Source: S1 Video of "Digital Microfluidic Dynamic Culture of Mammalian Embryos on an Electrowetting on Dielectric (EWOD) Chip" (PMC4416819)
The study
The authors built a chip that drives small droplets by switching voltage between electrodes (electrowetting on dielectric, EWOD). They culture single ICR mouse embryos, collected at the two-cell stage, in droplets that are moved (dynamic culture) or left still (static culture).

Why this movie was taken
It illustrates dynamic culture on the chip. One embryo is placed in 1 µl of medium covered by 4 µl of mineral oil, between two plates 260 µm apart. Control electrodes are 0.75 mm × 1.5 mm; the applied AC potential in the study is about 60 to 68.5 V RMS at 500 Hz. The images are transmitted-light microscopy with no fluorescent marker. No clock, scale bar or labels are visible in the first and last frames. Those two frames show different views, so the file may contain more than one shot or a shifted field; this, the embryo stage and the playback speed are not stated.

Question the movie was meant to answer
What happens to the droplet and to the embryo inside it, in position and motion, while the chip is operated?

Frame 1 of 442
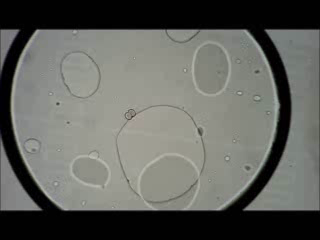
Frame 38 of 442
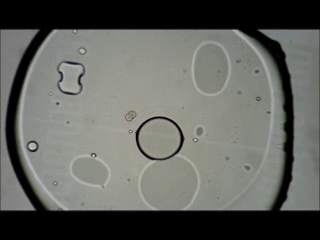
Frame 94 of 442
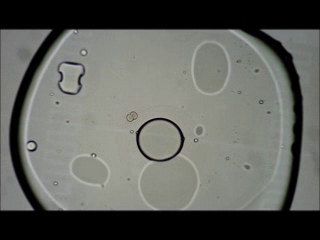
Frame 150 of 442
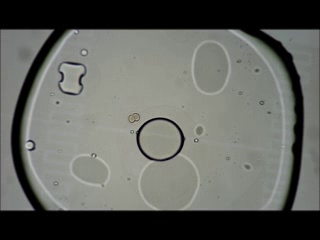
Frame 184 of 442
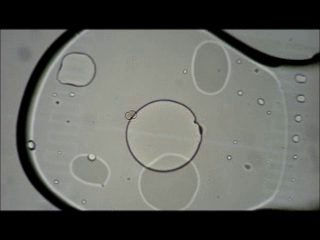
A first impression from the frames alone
Trapped oil droplets act as an internal gauge of electrode voltage. Between frames 13 and 26 the large dark-outlined patch shrinks to about half its width and small bright droplets become compact and dark-ringed. They hold that state through frame 164, then spread and brighten together by frames 176–184, as the front leaves. Pale-rimmed ovals do not switch. Established electrowetting physics predicts that oil on an energised plate beads as medium wets it better. The droplets may therefore supply the missing voltage record and show which plate is powered. The large drop does not fully regain its first width by frame 201, which hints at contact-line hysteresis, a split-off volume, or oil redistribution.

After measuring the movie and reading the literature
Trapped oil patches shrink when the chip switches
In a chip that moves embryo droplets with voltage, two patches of oil trapped in the medium and some small drops suddenly shrank and later partly spread back as the droplet moved, which known voltage-controlled wetting would explain, but the voltage was not recorded and only one cycle is seen.

No drive signal was recorded and no other movie exists, so the cause below is inferred from one cycle. The one further test possible came out negative: at the second switch, near frames 324-326, 0 of 6 drops left behind at the first electrode boundary changed abruptly.

What is seen: a mouse embryo sits in a drop of medium between two plates, with oil patches trapped inside. The large dark-outlined patch is steady at 6612 px^2 for 24 frames, collapses to 1424 at frame 26, holds at 1473 to frame 173, then re-spreads to 4165 by frame 184 and 4296 by frame 208. The other traced patch goes 1383, 634, 1013. Of 13 small objects clear of the front, 5 of 8 bright drops dim and re-brighten; 5 of 5 dark specks do not. Two drops beside outlines beaded but did not clearly re-spread. Both traced pale-rimmed ovals change by less than 1%. The front moves within about a frame, and the field shifts 0.2 px at the first event, so this is not focus, lighting or a splice.

What is inferred: energising the electrode makes medium wet the plate better and beads the oil; release lets it spread. The beaded state lasts about 140 frames with the front nearly still, which simple flow would not give. One patch becomes notched with lobes 18-20 px apart, near the weak 19-20 px comb repeat, and drops along the other boundary are about 20 px apart. All electrodes lie on the bottom plate, so silent ovals are probably on the top plate; no focus series proves it.

'Gauge' is too strong: no graded response, no calibration, and not every drop reports. Recovery to 65% and 73% of area fits contact-line hysteresis best, but lost oil and unfinished spreading remain open.

The paper's text does not mention the patches, though Fig 2D shows both states. Panel (a), 'before applied voltage', shows the beaded state, not that of frames 1-24. If beading means power on, the panel should not be used as an unpowered baseline.

The physics is ordinary. Oil contraction, splitting and hysteresis under voltage are the working principle and known faults of electrowetting displays. What is left is a modest new setting. Filming the oil with a logged drive in voltage steps, focusing on each plate, would decide it.

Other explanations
1. Flow or squeeze from the moving front (about 10%). For: same timing; 0 of 6 stationary drops away from the moving front responded at the second switch. Against: area holds at 1473±6 for about 140 frames with the front nearly still; notched outline.
2. Focus or illumination change (under 1%). Against: ovals and specks unchanged in the same frames; the outline splits and rejoins.
3. Splice or codec artefact (under 2%). Against: frames 26-30 and 176-182 show continuous motion; fixed features register to 0.2 px. Compression hides sub-frame timing.
4. Air rather than oil in the patches (about 10%); beading under voltage would be expected for either. The authors use mineral oil cover and label the surround 'Oil'.
5. Ovals silent for another reason than being on the top plate, such as pinned or fouled spots (about 25%). Their rim joins the pale line that stays behind when the front leaves (frames 189-201), which favours the passive plate.
6. For incomplete recovery only: split-off oil alone (about 20%), or spreading not finished (about 25%; 4165 at frame 184 to 4296 at frame 208).

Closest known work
Nearest opened: PMC8707651 (passages), electrowetting displays. Same: oil spreads with no voltage, contracts with voltage, can split into pieces that do not rejoin, and oil area depends on contact angle. Differs: designed pixels with a known drive. Left as new: only that accidental oil in an embryo-culture droplet does what is probably the same thing, with no drive record.
PMC12029425 (passages): simulated contraction at 30 V, re-spreading on release, hysteresis from contact-angle hysteresis.
PMC7407153 (passages): oil backflow and charge trapping.
PMC4451554 (passages) and PMC10136516 (passages): droplets in oil, and bovine embryos, on electrowetting chips; no trapped-oil readout in those passages.
PMC11314903 (abstract only, not opened): purpose-built capacitance sensing.
Oil-film entrapment under electrowetted drops is recalled from memory; searches in checks returned no open paper on it, so it is a lead only.

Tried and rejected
Circle-template fit failed on a non-circular outline, replaced by traced contours. Spectral comb pitch was dominated by trend, replaced by autocorrelation and peaks, still weak. Cap-volume estimate: resting angles of 10-20 degrees give beaded 71-99 and re-spread 19-36 degrees if volume is conserved; the resting angle is unknown, so no voltage was derived. Second-switch test: 0 of 6 abrupt changes; one drop (34,146) lost rim darkness gradually, -33 to -20 to -14, and the top drop (40,85) lost area, 82 to 66 to 58, as the front approached, not counted as switching. Drop (94,155), described as switching by eye, stayed dark-rimmed after release. Smoothing of the scalloped front after about frame 377 may be a power-off but could not be checked: no patch is in view. Matching of Fig 2D to frames is by eye.

